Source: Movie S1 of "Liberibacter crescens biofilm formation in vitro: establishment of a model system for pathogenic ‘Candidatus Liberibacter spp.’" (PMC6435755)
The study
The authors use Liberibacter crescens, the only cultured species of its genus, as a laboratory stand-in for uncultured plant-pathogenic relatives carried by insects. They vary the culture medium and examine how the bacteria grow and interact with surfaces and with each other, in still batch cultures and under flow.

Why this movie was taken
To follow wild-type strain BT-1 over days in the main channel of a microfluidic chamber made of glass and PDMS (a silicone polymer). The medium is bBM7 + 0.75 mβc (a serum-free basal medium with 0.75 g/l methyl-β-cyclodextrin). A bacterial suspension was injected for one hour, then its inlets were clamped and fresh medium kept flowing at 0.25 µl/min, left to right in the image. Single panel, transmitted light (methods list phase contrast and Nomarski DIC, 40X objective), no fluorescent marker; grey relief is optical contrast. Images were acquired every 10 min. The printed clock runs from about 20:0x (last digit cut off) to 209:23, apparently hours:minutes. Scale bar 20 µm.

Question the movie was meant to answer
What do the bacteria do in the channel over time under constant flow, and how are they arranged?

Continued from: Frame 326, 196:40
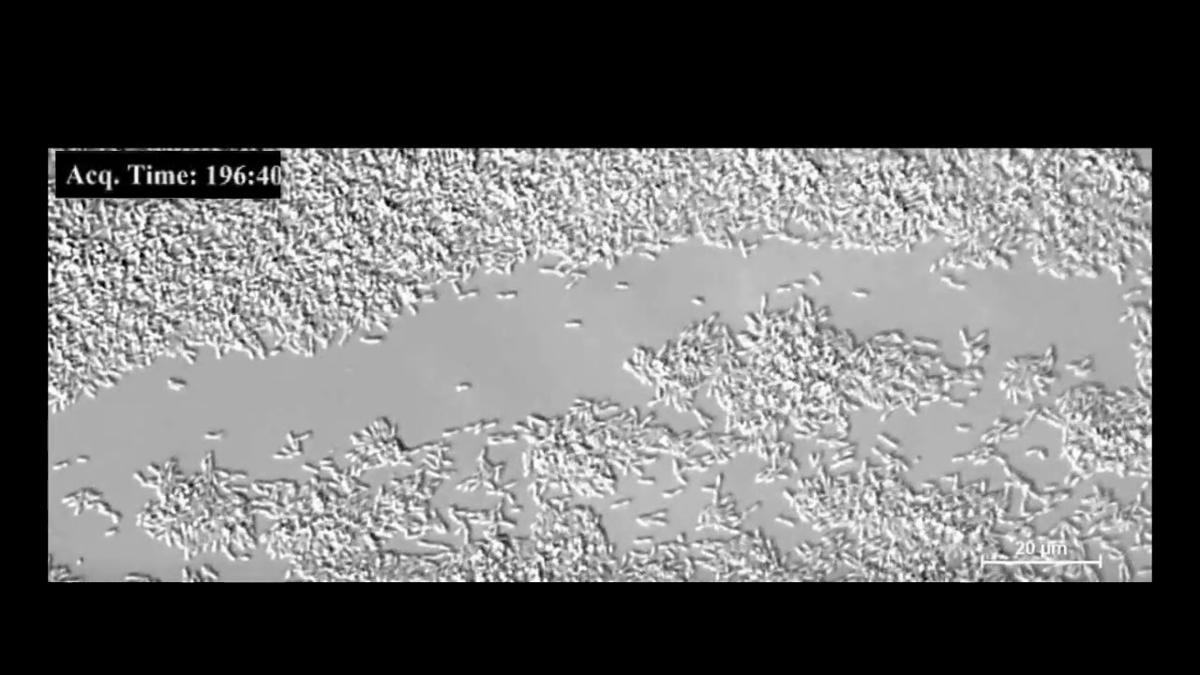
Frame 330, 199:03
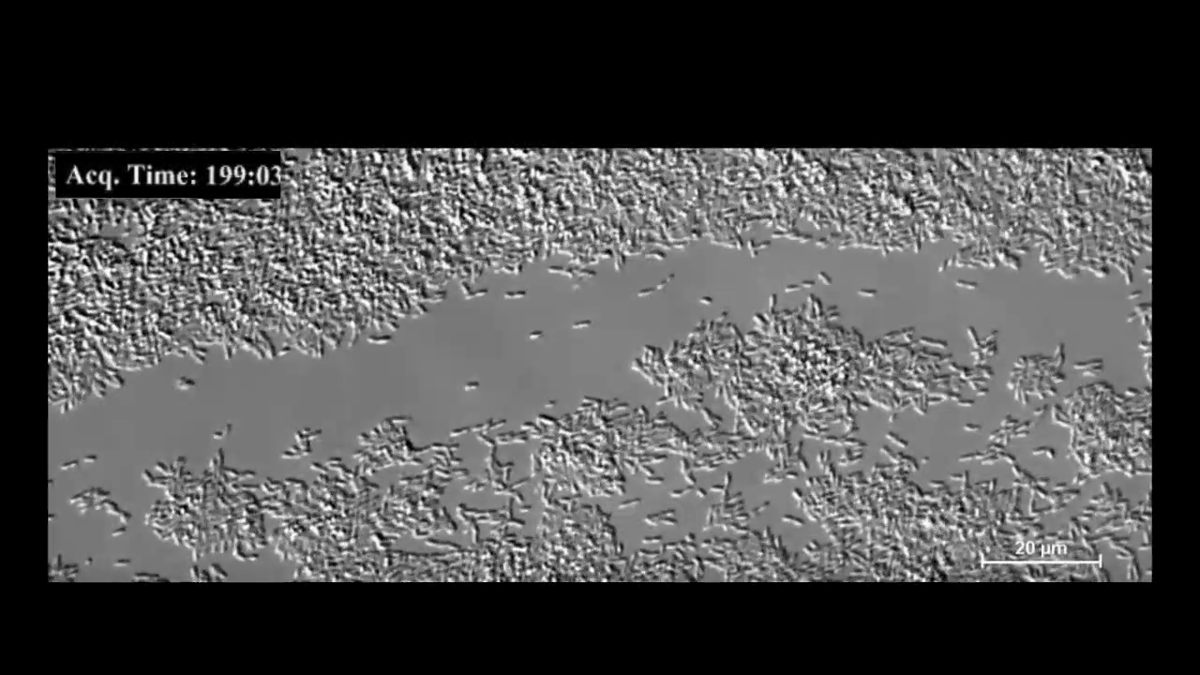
The dense *L. crescens* wedge appears to be losing cells from its interior, while its margin holds. Between 198:30 and 199:03 a bare-looking patch several micrometres across opens in the upstream wedge, and the crowded relief beside it gives way to distinct, oblique rods. The marginal rods still match one to one. A small clump, perhaps partly raised above the surface layer, probably let go and exposed attached cells beneath. A focus shift may contribute to the clearer rods, but is less likely to explain so local a gap. Where the cells went was not seen.

Exchange continues in the open lane. The rod near the wedge's underside is replaced by an oblique pair a few micrometres downstream by 197:50, and another rod settles upstream of it by 199:03. A lone rod near the lower colonies turns steep and then looks bent, probably hinging at a pole or division site. The other colonies and the recently divided pair barely change, as expected in about two hours.

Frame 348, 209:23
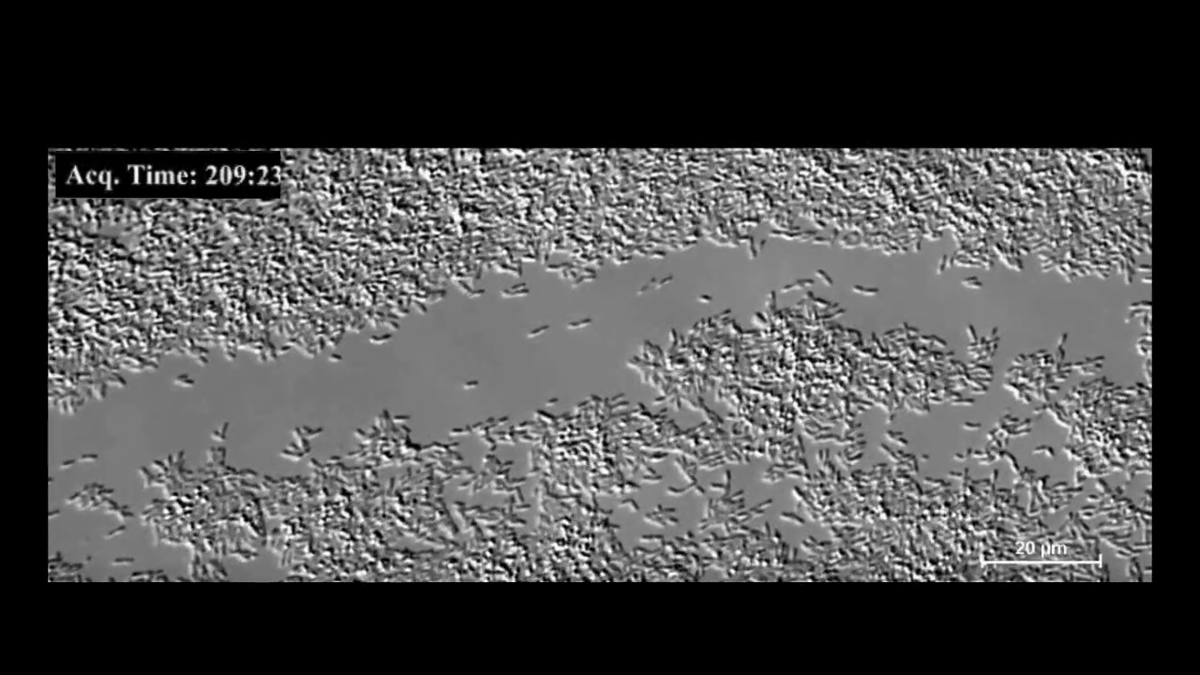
*L. crescens* ends this nine-day record as a patchy, mostly anchored mat that still fills in slowly and exchanges cells with the stream. Over these ten hours mid-channel cover rises by only about a tenth, the wedge front barely advances and the open lane survives. No wider shedding follows the interior loss suspected at 199:03, and the bare patch it left has not refilled.

The wedge's comb changes: long splayed rods give way to a more compact edge by about 206 h, and a short rod sits just outside it by 208:03. Rods may have pivoted inward or tilted upright, with one shed or a drifter caught. The divided pair in the lane opens into a V, suggesting daughters hinged at a contact. Two single rods farther along the lane lengthen, the newest by nearly half, while the old resident between them and the upstream margin does not, so recently settled cells can grow where an older one stays idle.

Downstream, the small round cluster splays and links to neighbouring rods, while loose rods below the mid-channel colony thin out. Colony interiors look more beaded; crowded rods could be standing on end, but focus could also produce this.

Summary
*Liberibacter crescens* colonizes this channel through adhesion, slow division in place and exchange of cells with the stream. At about 20 min, sparse rods and short chains lay on mostly bare surface. By 1:00 a dense wedge occupied the upstream corner, and by 1:30 it had extended along the channel, too fast for growth, so those cells were probably carried in and deposited as a group. Anchored founders then lengthened, and by 25:40–54:31 several had become forks, fans and stars, probably because daughters pivoted but stayed joined. By 102:42 these had filled into compact microcolonies; by 151:41 neighbours were merging, and by 209:23 they formed a patchy mat. Clusters doubled in covered area in roughly one to two days, and mid-channel cover as a whole in about 39 h until crowding; both include capture, shedding and overlap. New rods kept settling while some lone rods vanished, so capture is partly reversible, and some small groups gained members abruptly by capture. The wedge spread little: its upstream front advanced about 10 µm between 54:31 and 209:23. A largely open lane remained between wedge and mat.

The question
The bacteria attach, grow slowly and stay together under steady flow, forming irregular microcolonies that merge into a mat. Early isolated cells and late settlers often lie along the flow; cells within colonies point in many directions, and stars grow upstream as well as downstream, so crowding and contacts seem to outweigh drag. The movie answers this partly. Arrangement and filling-in are clear at 54:31, 102:42, 151:41 and 209:23. Division versus recruitment is mostly inferred, since individual separations were rarely resolved. The adhesive, colony thickness and whether flow itself causes this pattern remain unknown, because there is no label, depth view or no-flow comparison here. The study's companion movie shows a cell aggregate in these chambers stained for polysaccharide with calcofluor white, so a matrix is plausible, but it cannot be seen in this field.

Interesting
Some attached rods do not grow. Two in the lane persist from the first frame to 209:23 without lengthening, while nearby groups multiply and a rod that settled near 158 h divided about a day later. They could be dormant, damaged or dead. I am fairly sure of the difference, not its cause. Test with viability dyes and a growth reporter, comparing lone and clustered, old and newly settled cells.

Star-shaped groups suggest that daughters hinge at poles or division sites. This could reflect polar adhesin, as in some related bacteria, or incomplete separation. The geometry is convincing, the mechanism a guess. Test with lectin and membrane stains, high-magnification time-lapse, and adhesin mutants if available.

Loose rods move along the surface. One went about 40 µm downstream in steps over roughly 6 h (114:12 to about 120 h) while weaving across the flow; another lay about 14 µm farther upstream between 114:12 and 117:12. I am fairly confident of both paths, less so of the cause. Drag with repeated recapture could explain downstream hops but not upstream runs. BT-1 twitches on agar by Tad pili (PMC8513845), so pilus-driven crawling is a good candidate. Test with images every few seconds, varied flow rate and a pilus-retraction mutant.

